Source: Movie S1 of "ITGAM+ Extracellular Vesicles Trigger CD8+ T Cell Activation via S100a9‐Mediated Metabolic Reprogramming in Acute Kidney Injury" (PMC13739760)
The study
The authors injure mouse kidneys by clamping the renal pedicle for 35 min and then restoring blood flow (ischemia-reperfusion injury, IRI), and study EVs released by myeloid cells carrying the surface marker ITGAM (CD11b).

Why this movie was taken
To follow EVs and T cells in live kidney tissue. The reporter mice (CD63-PAGFP ITGAM-KI) make the EV protein CD63 fused to PA-GFP in ITGAM+ cells. Fluorescent antibodies were injected intravenously and the kidney was cut into 25 µm live slices. Green: PA-GFP (labelled EVs); yellow: CD8 (T cells); red: LYVE1 (lymphatic vessels). Single panel, a 3D view from confocal stacks. Methods give one stack every 5 min for 100 min, but the colour bar reads time points 1 to 25, so exact timing is unsure. Scale bar 5 µm. Arrows mark Cell1 and Cell2; the dashed white outlines are not explained. The file is taken to be the IRI kidney; a sham-operated control is in Movie S2.

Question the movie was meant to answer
Where are the labelled EVs and CD8+ T cells relative to the lymphatic vessels, and how, if at all, do their positions and contacts change over time?

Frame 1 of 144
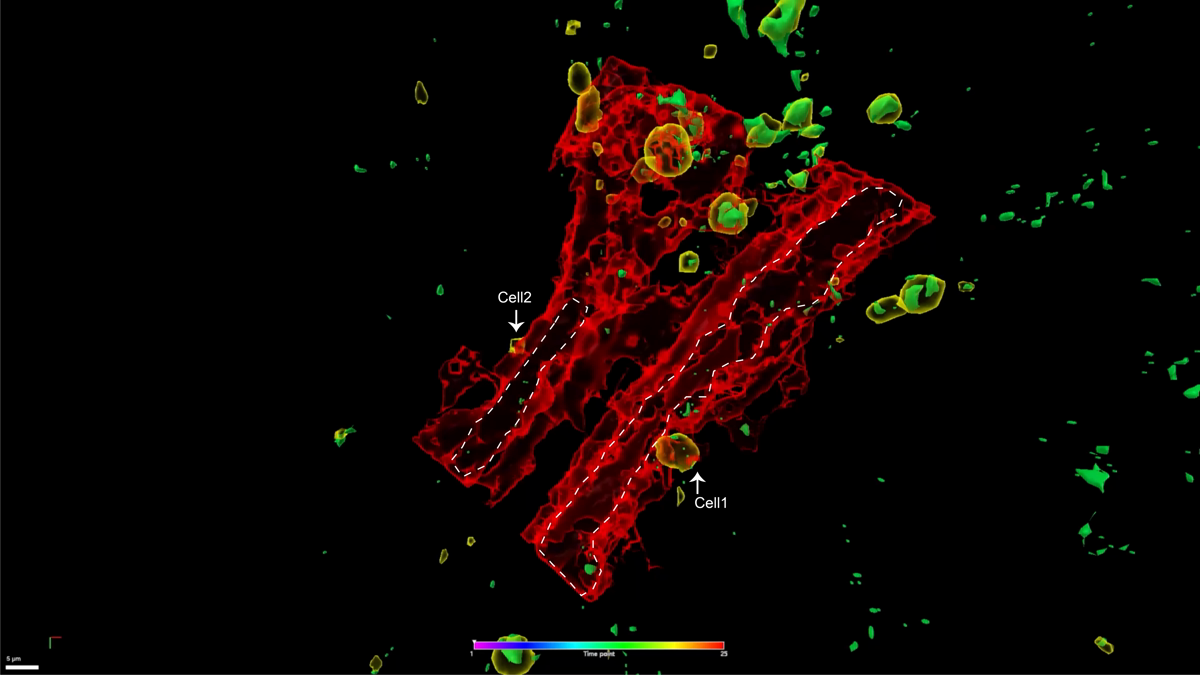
The renal lymphatics here are the likely exit route for immune cells and vesicles from injured tissue. In other tissues, thin-walled lymphatic capillaries take up interstitial fluid, and leukocytes enter between their loosely joined endothelial cells, to be carried to draining nodes. After ischemia-reperfusion, ITGAM+ myeloid cells infiltrate the kidney and release EVs; the experiment asks whether those EVs and CD8+ T cells meet at, or move along, these vessels. A cut slice lacks normal lymph flow, so later displacement would more likely reflect crawling, diffusion or tissue drift.

At the start, LYVE1+ endothelium forms two elongated limbs joined to a broader, netlike region. The dashed outlines follow LYVE1-poor channels, probably lumens, holding a few small CD63 puncta. Most CD63 signal lies outside them, scattered through the interstitium or clustered near the upper vessel. The larger pieces span several micrometres, far too big for single EVs, so they are probably aggregates or CD63+ compartments of the myeloid cells themselves.

Several CD8+ bodies already overlap CD63 signal, suggesting bound or internalised EVs, though overlap along the viewing axis could mimic this. Cell1, about 6–7 µm across and lymphocyte-sized, abuts the outer vessel wall. Cell2, only about 2 µm, also touches a wall but may be a fragment or a partly labelled cell.

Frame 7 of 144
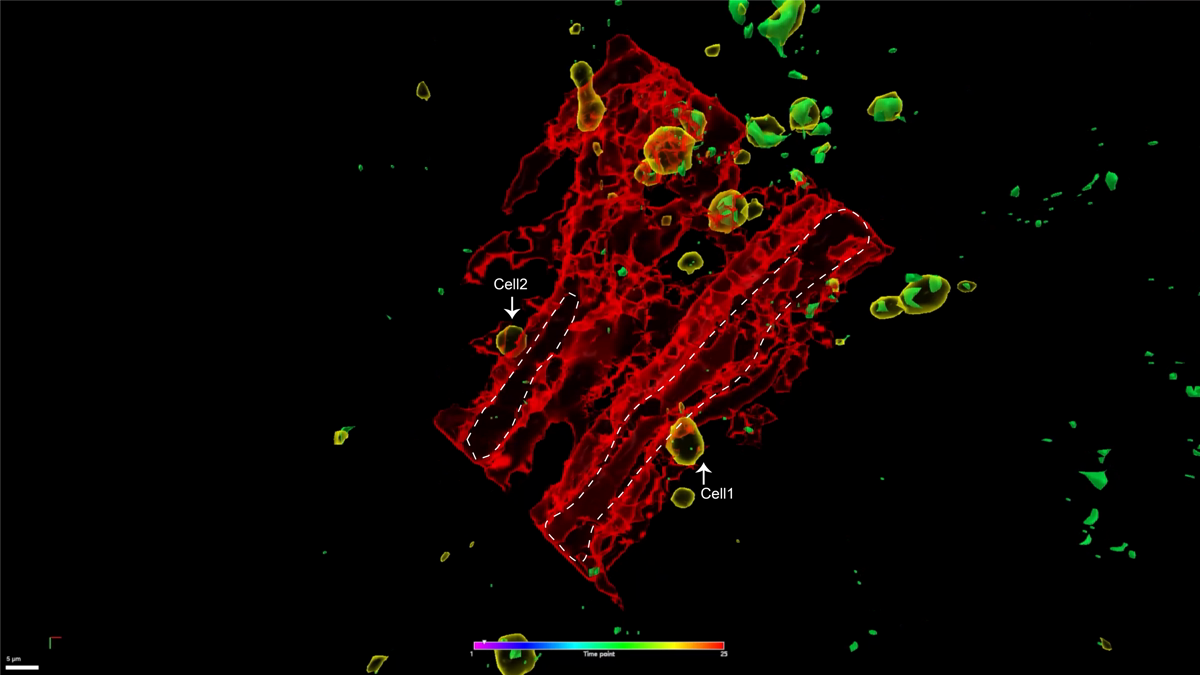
Cell1 has begun to polarise beside the lymphatic, consistent with a CD8+ T cell probing the endothelium. Over one time point it lengthens to about 7.5 µm and slides roughly 2 µm, almost all of it along the vessel wall rather than across it, with its leading end overlapping the LYVE1+ wall. A tiny separate CD8+ piece lies just ahead of that end, possibly the tip of a process too thin to detect. It has not clearly entered the lumen, since overlap in this projection could also mean it lies above or below the wall. The larger CD63 piece that overlapped Cell1 is no longer visible and only a few puncta remain, so there is no sign yet of carried cargo. A CD63 cluster on the wall just ahead of Cell1 also disappears from view, through fading or masking as easily as removal.

Cell2 now spans about 4–5 µm beside the other limb, so the earlier fragment idea looks less likely; more of one T cell has probably become detectable, rather than the cell growing.

Other CD8+ cells and the largest CD63 bodies barely move, which argues against whole-slice drift, but total detected CD63 area drops by about a quarter. The LYVE1+ limbs shorten at their ends and wisps appear alongside, through tissue deformation or altered surface detection. Because the outlines follow this changing vessel, a CD63 body near the lower end falls outside with little movement of its own, so this is not evidence of exit.

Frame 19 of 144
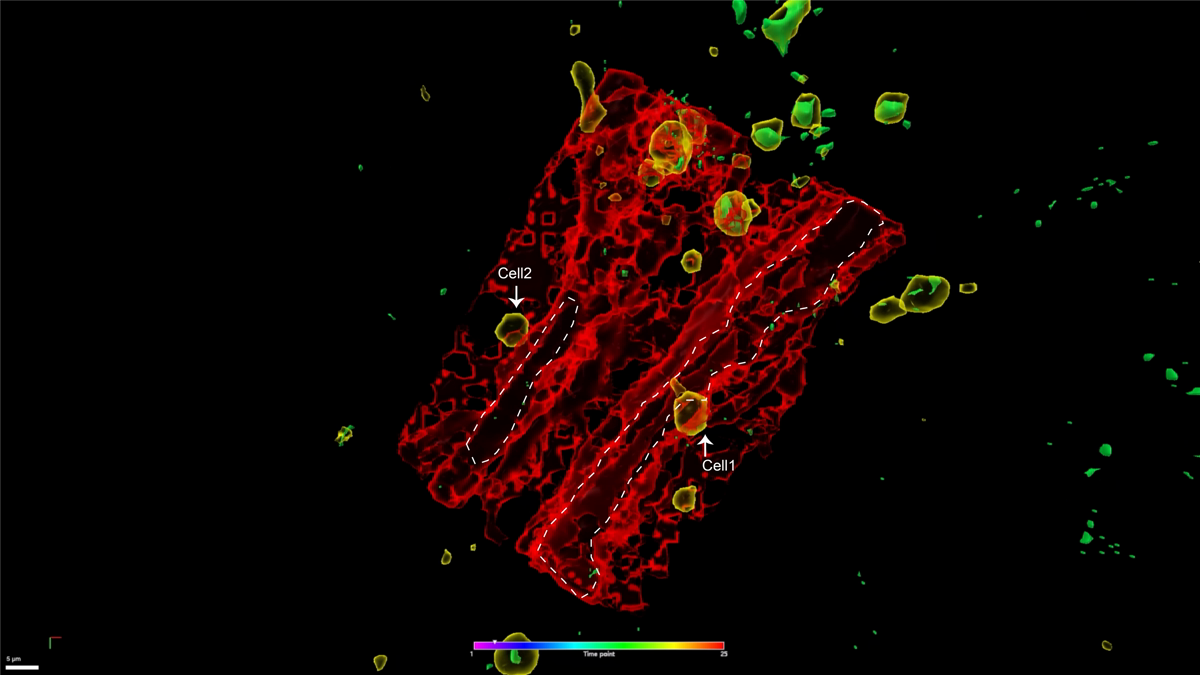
Cell1 now looks like a migrating T cell, with its body polarised behind a narrow process. Over one time point it advances about 4–5 µm, partly along the vessel and about 3 µm toward it, while neighbouring CD8+ cells stay nearly fixed, and it extends a roughly 3 µm protrusion across the LYVE1+ wall into the outlined channel. The body still straddles the channel's edge, so this fits early transmigration, though a cell crawling over the vessel would look similar in projection. Its body now covers the stretch of wall where a CD63 cluster lay at the start; one coincidence cannot show that the cluster drew it there.

Small CD63 puncta at the place Cell1 has vacated now lie behind it, at least one of them within about 1 µm of a punctum that had overlapped the cell, so that signal was probably extracellular or at another depth rather than cargo. Cell2 slides only 1–2 µm along the outside of its limb.

LYVE1 mesh spreads beyond both limbs too fast for vessel growth, so the earlier shortening was probably also largely altered surface detection. The nearly stationary CD63 body near the lower end is back inside the redrawn outline, so it did not enter.

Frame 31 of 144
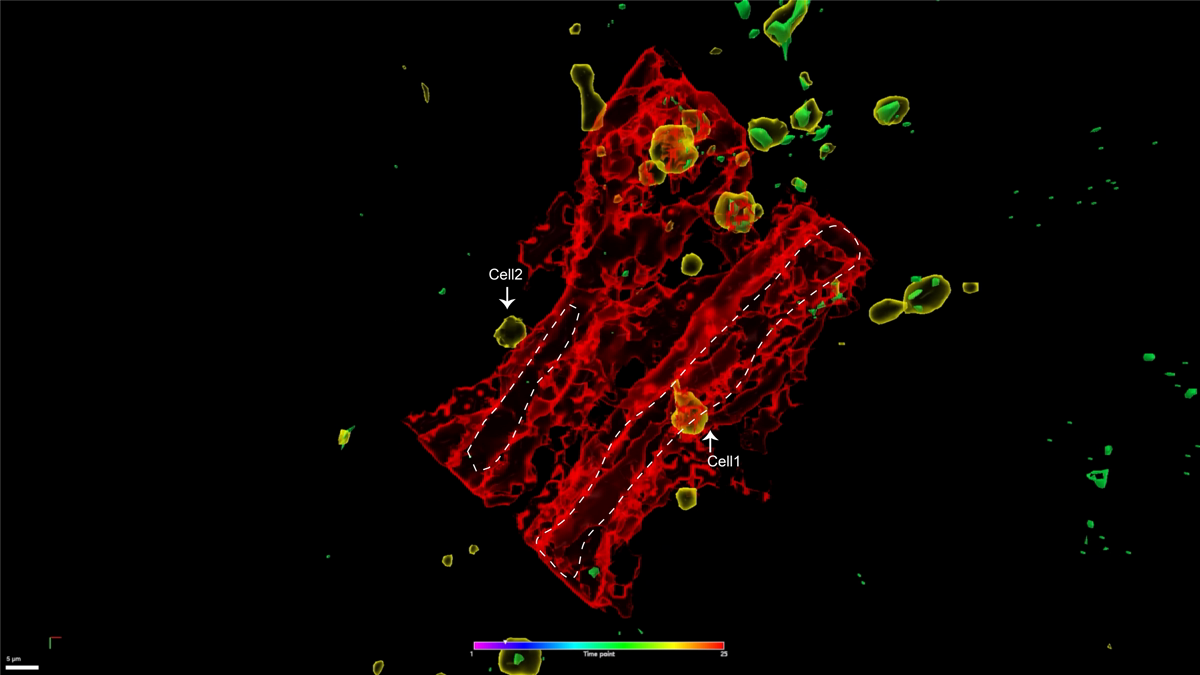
Cell1 has paused with its protrusion held in place, and its rear is reshaping. The tip stays at the far side of the outlined channel and the body advances less than about 1 µm, while the base of the process widens so that the cell becomes a teardrop. A T cell pushing its contents into an anchored leading process would look like this, but so would one stalled on the wall. More of the body now lies inside the outline mainly because the outline was redrawn, so this does not show further entry. Cell1 carries no obvious CD63 signal.

Cell2 stays against the outside of its limb. The LYVE1 mesh around it has receded, supporting unstable surface detection.

Large CD63 bodies stay within several CD8+ outlines near the upper vessel, which makes chance overlap less likely but does not prove uptake. CD63 pieces near the upper end of Cell1's limb look larger but remain in its wall region, without clear passage into the channel.

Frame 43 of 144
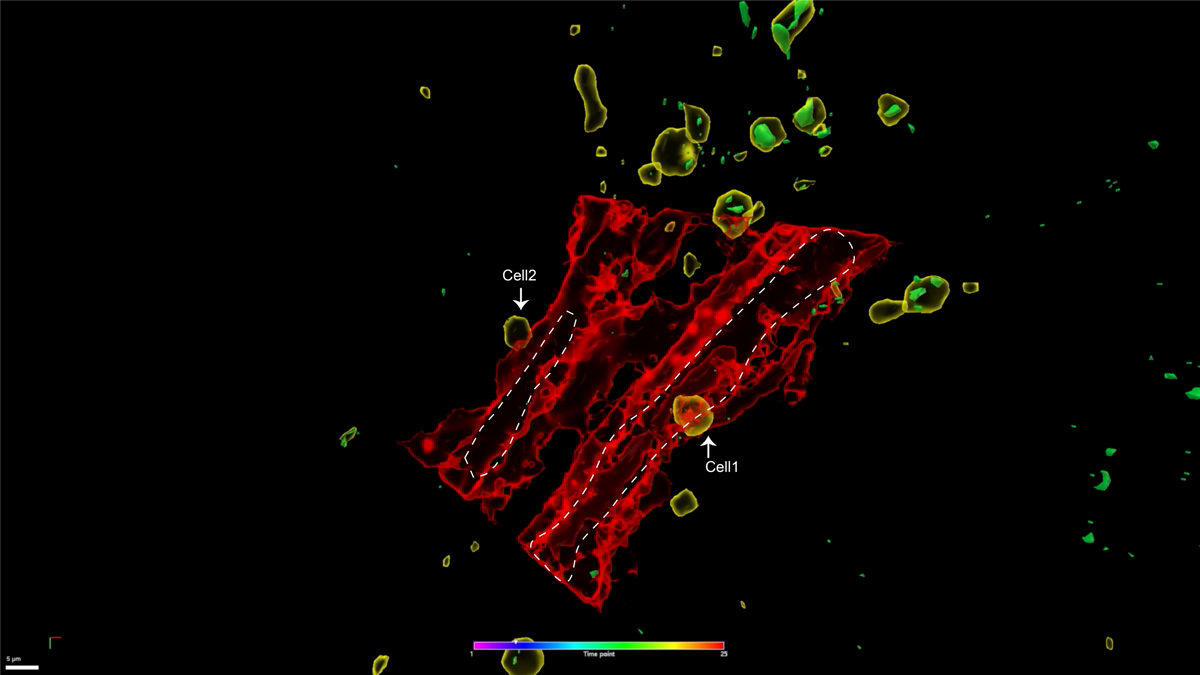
Cell1 has withdrawn its protrusion rather than following it across the lymphatic, as if a T cell had probed the wall and lost its polarity. Over one time point, the teardrop rounds up and the process disappears, while the body stays within about 1 µm of its former position, still straddling the outlined channel's edge. This weakens my earlier idea that the cell was pushing its contents into an anchored process, and transmigration remains unproven. No CD63 body clearly travels with it.

Cell2 keeps to its limb. It narrows and shifts less than 1 µm, mostly along the vessel, and its lower edge overlaps the LYVE1+ wall as it did two time points earlier, so contact persists without closer approach or entry.

The upper LYVE1 mesh vanishes almost completely while the CD8+ cells over it hardly move. Surface detection probably failed there, so those cells did not leave the vessel. With the mesh gone, more CD63 shows inside two of those cells although CD63 in the whole field keeps shrinking, so the mesh had probably been hiding some of it. This supports a continuing association, though not uptake.

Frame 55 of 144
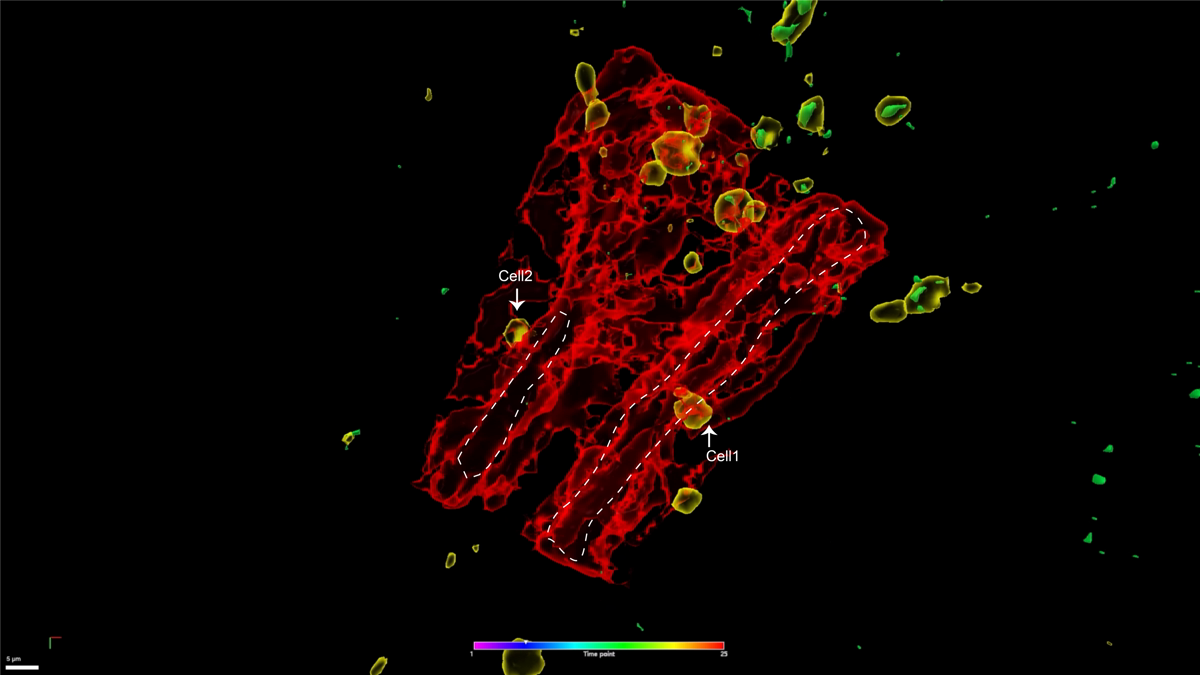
Cell1 appears to be probing the lymphatic again from the same spot. Over one time point, this CD8+ T cell puts out a small bud, about 2 µm long, on its channel-facing side, near where the earlier process had been, while its body moves less than 1 µm and still straddles the outline. Repeated extension with little advance would fit a T cell held at the wall by adhesion, but so would a cell palpating the vessel from above or below. Entry remains unproven, and Cell1 still carries no obvious CD63.

Cell2 stays put. LYVE1 mesh now spreads around its outer side, so its apparent enclosure does not show entry. The upper mesh likewise returns across nearly stationary CD8+ cells, strengthening the case for unstable surface detection.

CD63 bodies persist within several CD8+ outlines. They shrink sharply in the cells the mesh has just covered, whereas one in a cell well clear of it does not, so masking by the mesh explains much of that loss better than digestion or release. The body near the lower end of Cell1's limb is no longer visible. Nothing shows it passing along the channel; fading or masking is as likely as transport.

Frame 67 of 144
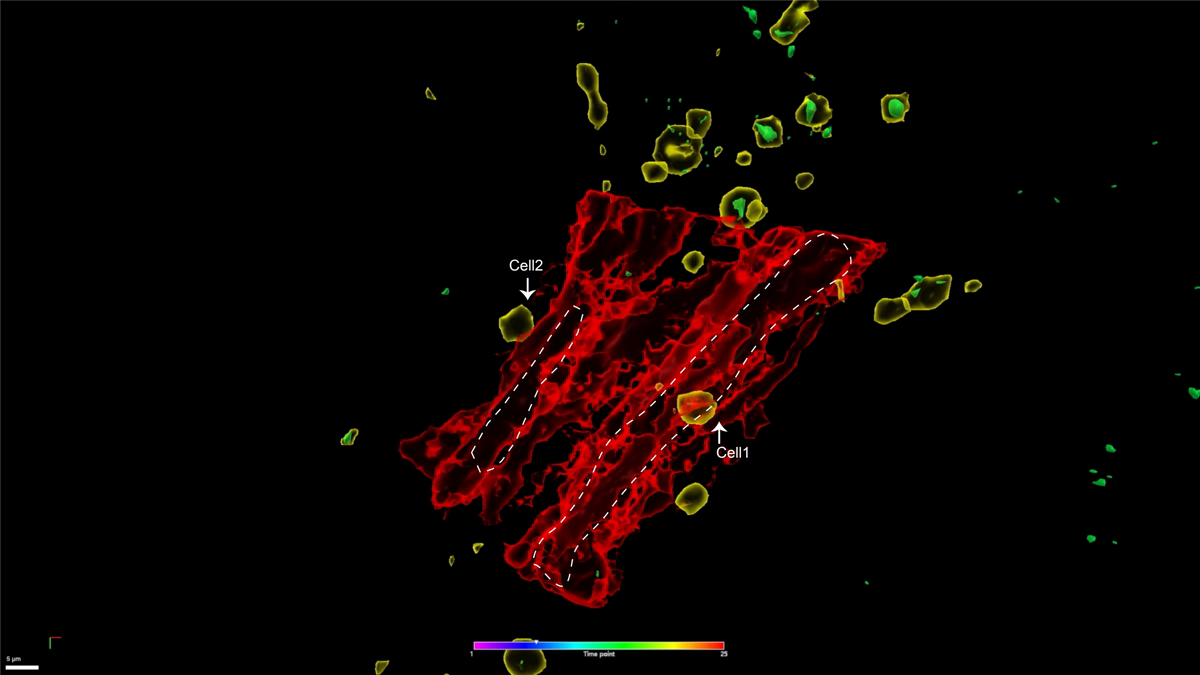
Cell1 has drawn in its second bud without following it, so this CD8+ T cell still appears to be probing the lymphatic from one spot. Over one time point it becomes a smooth oval and its centre shifts less than 1 µm, along the vessel rather than into it. More of it lies inside the outline mainly because the outline was redrawn, so entry remains unproven. A tiny CD8+ fragment appears at the channel's far edge, possibly shed membrane or part of another cell, but nothing links it to Cell1.

Cell2 moves about 1 µm and stays outside its limb, touching the wall. Its apparent widening to about 5 µm could be spreading or better detection.

The upper LYVE1 mesh disappears again from nearly stationary CD8+ cells, as expected if its surface detection is unstable. CD63 in the cells it uncovers looks larger, as it did when the mesh last vanished, so these bodies were probably there all along rather than newly acquired; a small cell away from them loses its visible CD63. A faint CD63 signal is back near the lower end of Cell1's limb, almost where the body vanished, so that body probably never left. The labelled EV signal shows no clear passage into either channel.

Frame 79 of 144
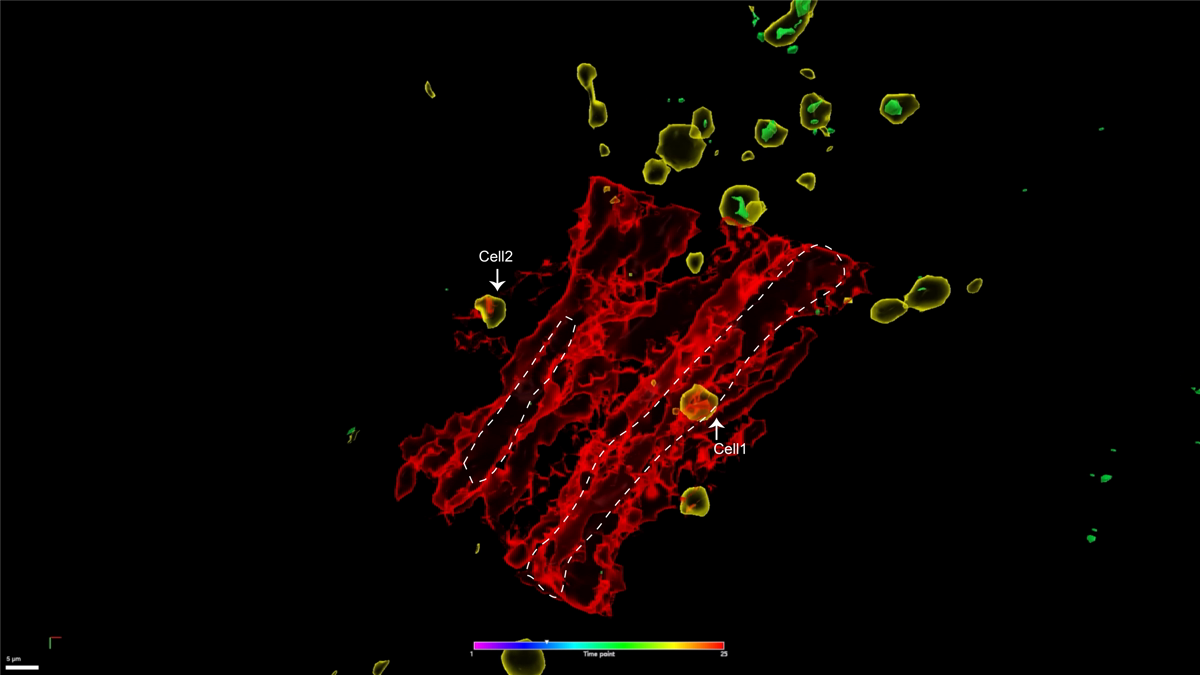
Cell2 has left the lymphatic wall instead of entering, so its contact with the endothelium was reversible. Over one time point, this CD8+ T cell moves about 4 µm outward, opening a gap from its limb, and becomes notched on the side facing away from it. Most other CD8+ cells hardly move, so it probably crawled, though slight slipping in the cut tissue is possible. LYVE1 signal now overlaps Cell2 and forms wisps around it; unstable surface detection, or membrane above or below the cell, could explain this as well as transferred material.

Cell1 stays anchored. It rounds up and shifts just under 1 µm, almost entirely along the vessel and not deeper into the channel. Nearly all of it now lies inside the outline chiefly because the outline was redrawn, so this does not support slow entry. It carries no obvious CD63.

CD63 bodies persist in several CD8+ cells near the upper vessel, though one looks more fragmented, and the labelled EV signal still shows no passage along either channel.

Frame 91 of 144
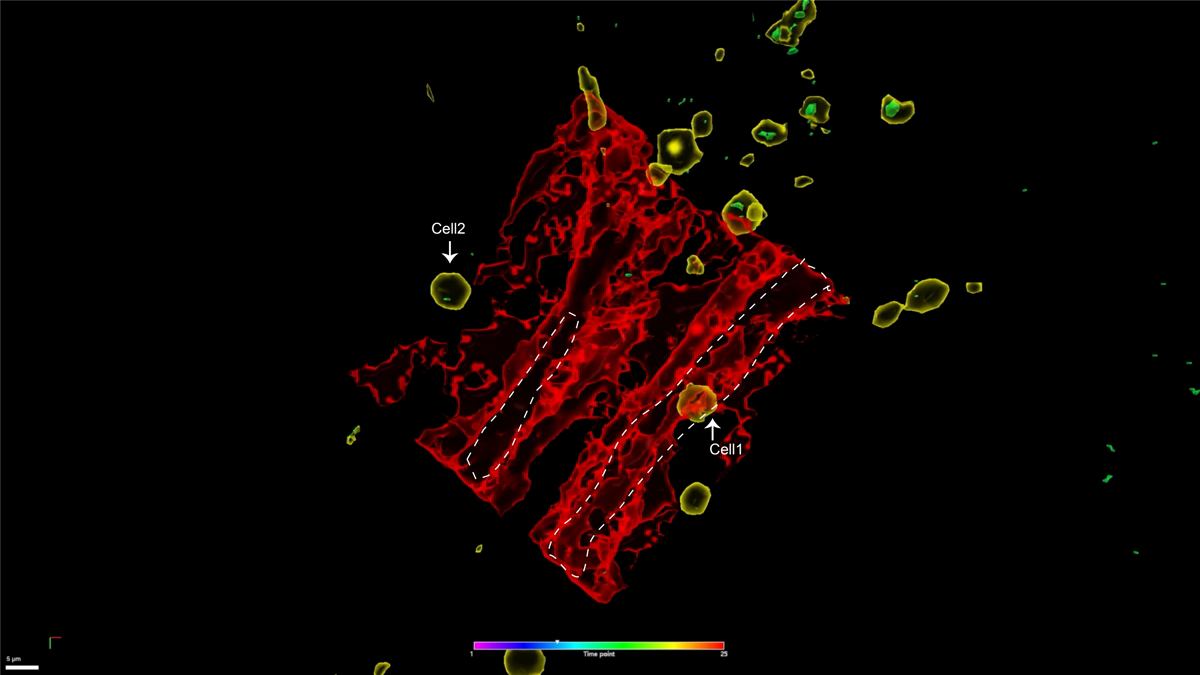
Cell2 keeps moving away from the lymphatic, as expected of a CD8+ T cell that has let go of the endothelium and is crawling through the interstitium. In one time point it travels another 7 µm or so outward and rounds up to roughly 6 µm, while neighbouring CD8+ cells barely move, which makes tissue slippage less likely. The LYVE1 signal that overlapped it is gone, so transferred vessel material now looks unlikely. Cell2 now overlaps a small CD63 punctum, about 1–2 µm from one that had stayed almost still in the interstitium since the start. The T cell probably met a vesicle cluster already in the tissue, but one overlap cannot show binding or uptake.

Cell1 stays over the outlined channel's edge, shifting less than 1 µm with no obvious CD63, so its longer residence contrasts with Cell2's detachment. A CD63 punctum in the LYVE1 mesh between the limbs is detectable again at the spot it has held since the start; it is a recurring detection, not an arrival, and no CD63 clearly travels along either channel. The mesh's rapid return again fits unstable surface detection.

